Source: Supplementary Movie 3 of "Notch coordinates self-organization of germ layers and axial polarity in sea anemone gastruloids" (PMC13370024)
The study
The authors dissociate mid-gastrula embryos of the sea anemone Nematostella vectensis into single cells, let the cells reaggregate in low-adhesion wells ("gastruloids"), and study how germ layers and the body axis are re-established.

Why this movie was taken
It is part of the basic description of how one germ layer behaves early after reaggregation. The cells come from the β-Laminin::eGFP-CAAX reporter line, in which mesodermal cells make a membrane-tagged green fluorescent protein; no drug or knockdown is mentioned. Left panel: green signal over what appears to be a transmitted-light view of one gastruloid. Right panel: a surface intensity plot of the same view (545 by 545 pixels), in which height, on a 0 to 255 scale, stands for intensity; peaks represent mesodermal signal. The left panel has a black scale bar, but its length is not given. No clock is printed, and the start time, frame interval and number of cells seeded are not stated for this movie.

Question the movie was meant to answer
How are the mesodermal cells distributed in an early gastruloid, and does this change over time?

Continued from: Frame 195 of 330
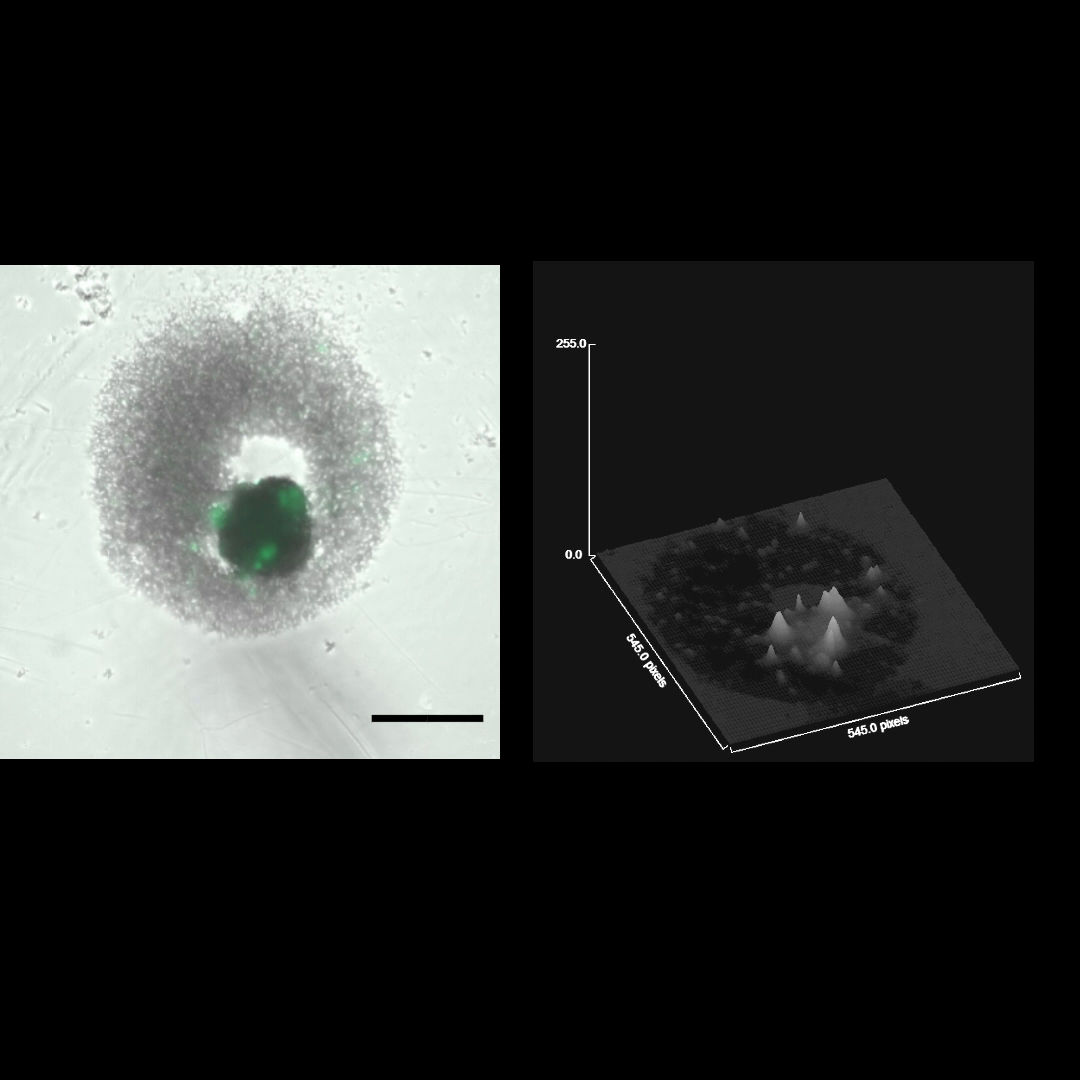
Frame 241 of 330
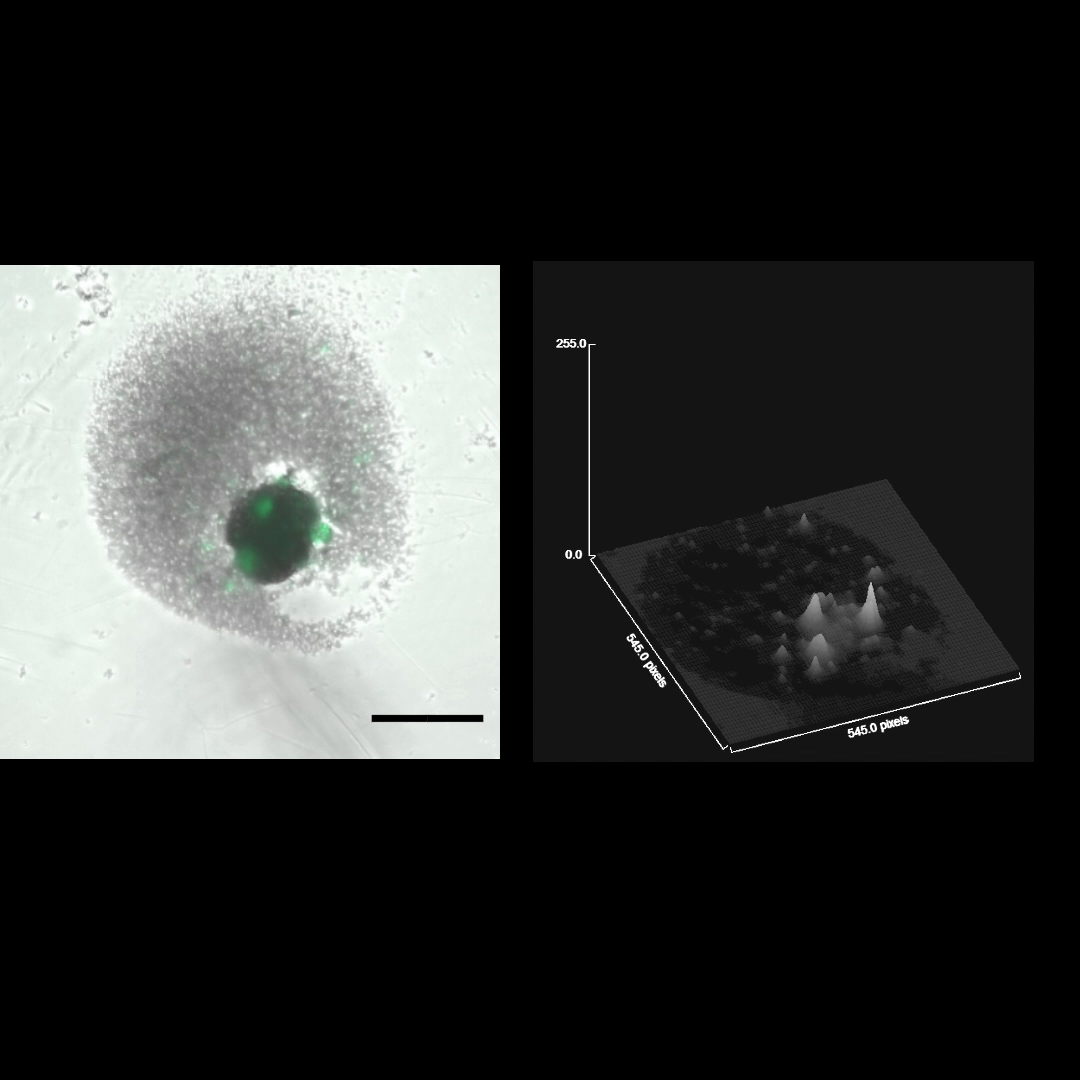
The gastruloid now spins mainly in place. Its three main mesodermal islands turn together, first by about 120 degrees clockwise between two successive recorded images, then by a further 50 degrees or so, slowing with each image until it nearly stops. Nothing is recorded within the large step, so its speed is unknown and it could even have gone the longer way round. The islands keep their order, their distances from the centre and their compact or diffuse look, so whole-body rotation explains the change far better than migration.

The protruding island stays with the mass throughout, so it is attached after all, but it is deformable: just after the big turn it lies as a crescent along the edge, then it rounds into a compact knob, giving the sharp peak. Viscous drag followed by cohesive recoil could explain this, though tilting and overlap could also contribute. A smaller reporter-positive tag stays on the edge nearby.

The old cavity refills while another opens beside the gastruloid, where it had not just been sitting, and the halo bulges outward beyond it. A reporter-positive spot in the halo on the other side drifts toward the gastruloid by about a sixth of its diameter, so the loose material itself is moving. Local flow, perhaps from still-unseen cilia, probably displaces these particles. The islands remain separate, with no clear advance toward one domain.

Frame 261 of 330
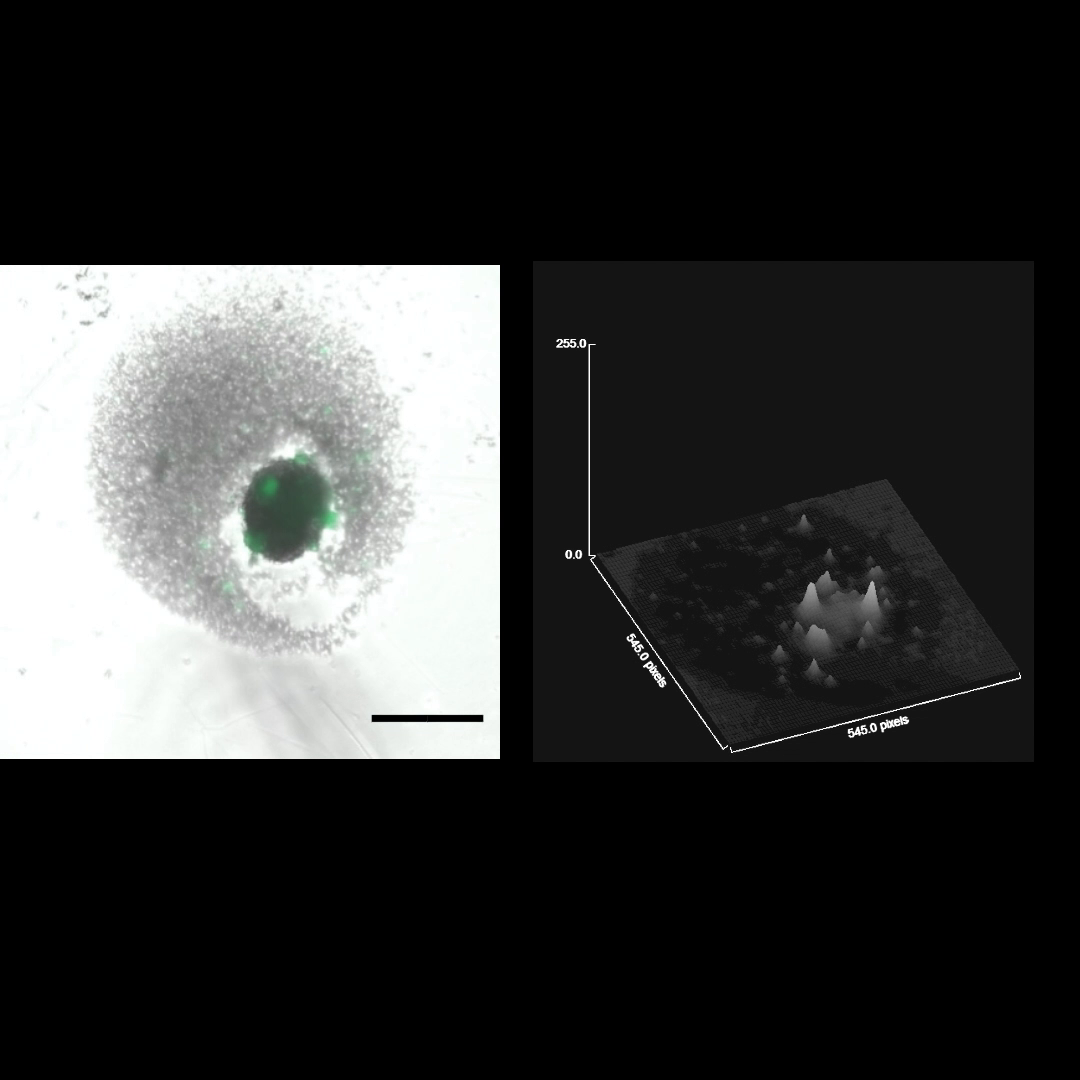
The gastruloid nearly stops turning and drifts about a quarter of its diameter back toward the halo's interior, while the reporter-positive spots in the halo hold their places. Its three main mesodermal islands and the small tag keep the same order and change angle only slightly, so the large spins of the last interval were episodic. Continued motion without a fixed turning direction would fit ciliary beating that is weak or not yet coordinated, though flow in the well remains possible.

A clear zone now borders much of the mass and joins the cavity behind it. The tissue's retreat accounts for part of this; surface flow may also be pushing loose particles away, although the brighter final image exaggerates the clearing.

The lower-flank island now sits closer to the margin and slightly protrudes, and another small reporter-positive bit shows on the opposite flank. Slight tilting could expose both, as could mesodermal cells settling at the surface. The islands have not merged, so sorting seems stalled at several separate domains.

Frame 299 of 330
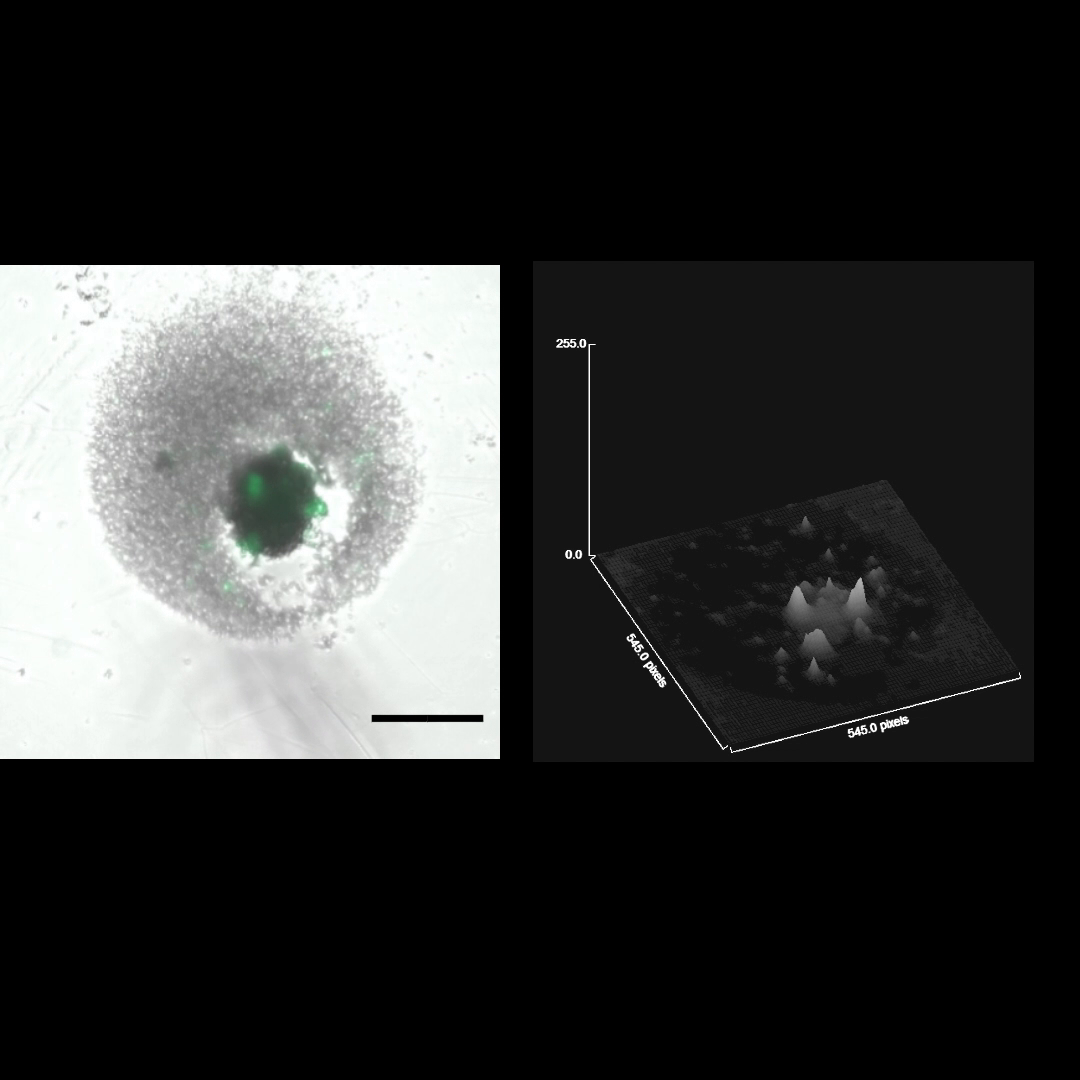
The gastruloid behaves as a mechanically coherent tissue: it stays almost in place for most of the interval, then shifts by about an eighth of its diameter. The clear pocket on the side it moves toward narrows while one opens behind it, and outlying reporter-positive spots stay put. The three main mesodermal islands turn only about 10 degrees, now counterclockwise, with spacing preserved to within a few percent. That reversal fits weak or uncoordinated cilia, though well flow could also do it.

The islands neither merge nor brighten clearly, so sorting remains stalled; cohesive surrounding tissue may be holding them apart.

The surface becomes more knobbly. The flank island protrudes as a small lobe, with signal partly outlining it as membrane-tagged eGFP would, while a thin tag projects near the lower island. The small reporter-positive bit on the opposite flank now sits in a broader, dimmer bump, perhaps a clump that attached there. These may be loosely integrated cells being captured or shed; tilting could also expose them.

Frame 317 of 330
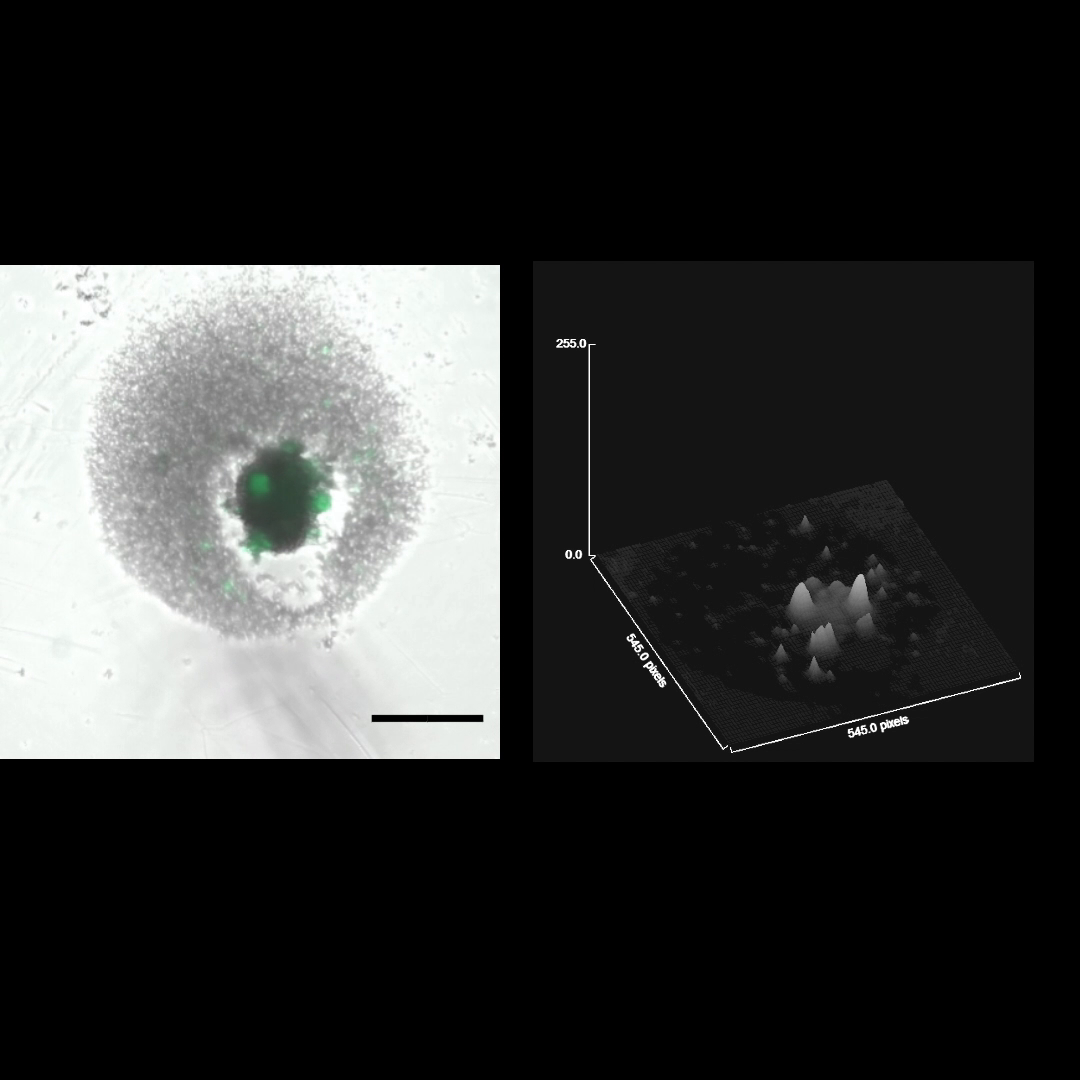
The gastruloid is consolidating its mesodermal islands without joining them. Between the two new images recorded here, the body shifts by about a tenth of its diameter away from one flank, then slips partway back. The three main islands keep their order and spacing and turn by no more than a few degrees. Outlying reporter-positive spots hold their places, so this is again movement of the tissue, not of individual mesodermal cells.

The island on the right flank, previously a partly outlined lobe, fills in and rounds into a compact knob, and the upper-left one also becomes rounder, with broader peaks in the plot. Cohesion within each island probably drives this, though a change in tilt or focus could contribute. The lower island stays irregular, with several close peaks, and may be a loosely packed group. The dim upper bump now stands out as a narrow-based knob and the outline of the whole body is more ragged, which argues against smooth epithelial sealing of this surface.

A clear space opens on the side the mass left and persists after its partial return, so displacement alone does not fully explain it; local flow, perhaps ciliary, may help keep particles away.

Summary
Dissociated Nematostella cells rebuild a tissue by adhering, contracting and sorting, probably through cadherins and actomyosin, though the movie labels neither. Times are frame numbers, since no clock is given; the movie holds only 35 distinct images, each repeated for 9 or 10 frames, so speeds are unknown. At frame 1, mesodermal cells are intermixed as many small spots in a lobed mass. By frame 119 the mass has rounded up and lost about half its projected area, while loose cells and probable debris spread into a halo; it goes on shrinking to little more than a third of its starting area by about frame 204. Mesodermal cells meet, join into streaks and arcs (by frame 72) and round into three main islands (by frame 119), as cells that prefer their own kind would. In intact Nematostella embryos the endomesoderm does use a different cell-adhesion system from the ectoderm (PMC6067901). From frames 129–138 the gastruloid detaches and shifts as one body, and it makes large turns at frames 166 and 204. Cilia are a plausible but unseen motor. The islands travel and turn together, so they are held within coherent tissue. After frame 119 they change shape, and some protrude by frames 261–317, but they do not merge into one domain.

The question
Mesodermal cells begin scattered through the early gastruloid, and their distribution does change: many small spots at frame 1 become local streaks and arcs by frame 72 and three main islands by frame 119. Early on, spots draw closer only as much as the mass shrinks; after frame 25 neighbours join although the pattern as a whole hardly contracts. The islands then stay separate through frames 176, 261 and 317, with smaller patches coming in and out of view. Later changes in island position mostly reflect movement of the whole body. The movie answers the question partly. Clustering is clear, but a projected view of one opaque gastruloid cannot give cell depth or numbers, exclude some reporter loss or gain, or separate active migration from adhesion after chance contact. No mesodermal pole or axis appears.

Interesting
First, sorting stalls at several islands while the body stays coherent (frames 119–317). Surrounding tissue may have become too cohesive for islands to meet, or the movie may end too soon. I am fairly sure of the stall, unsure of the cause. Light-sheet tracking, with weakened cadherin adhesion or actomyosin inhibition, would test it.

Second, the gastruloid shifts and turns episodically, with turns in both senses, while most outlying reporter-positive spots stay put (frames 129–317). This could be the onset of uncoordinated ciliary beating. Whole-body motion is well supported; ciliary driving is only moderately likely, and the halo's own drift near frames 204–232 shows that loose material moves too. High-speed imaging, tracer beads, acetylated-tubulin staining and reversible deciliation would separate it from well flow.

Third, mesodermal islands protrude at the surface (frames 176, 261, 317), although embryonic mesoderm lies inside. They may be awaiting internalization, or be loosely attached cells about to be shed. In the study's companion movie of SnailA::mCherry, mesodermal clusters also protrude at about 10 hours on its clock; one then sinks inside and spreads, two still protrude at about 17 hours, and most signal is internal by 22.5 hours. That favours awaiting internalization, but this movie does not show it. Longer 3D imaging with ectodermal and cell-death markers would show whether ectoderm covers the islands.

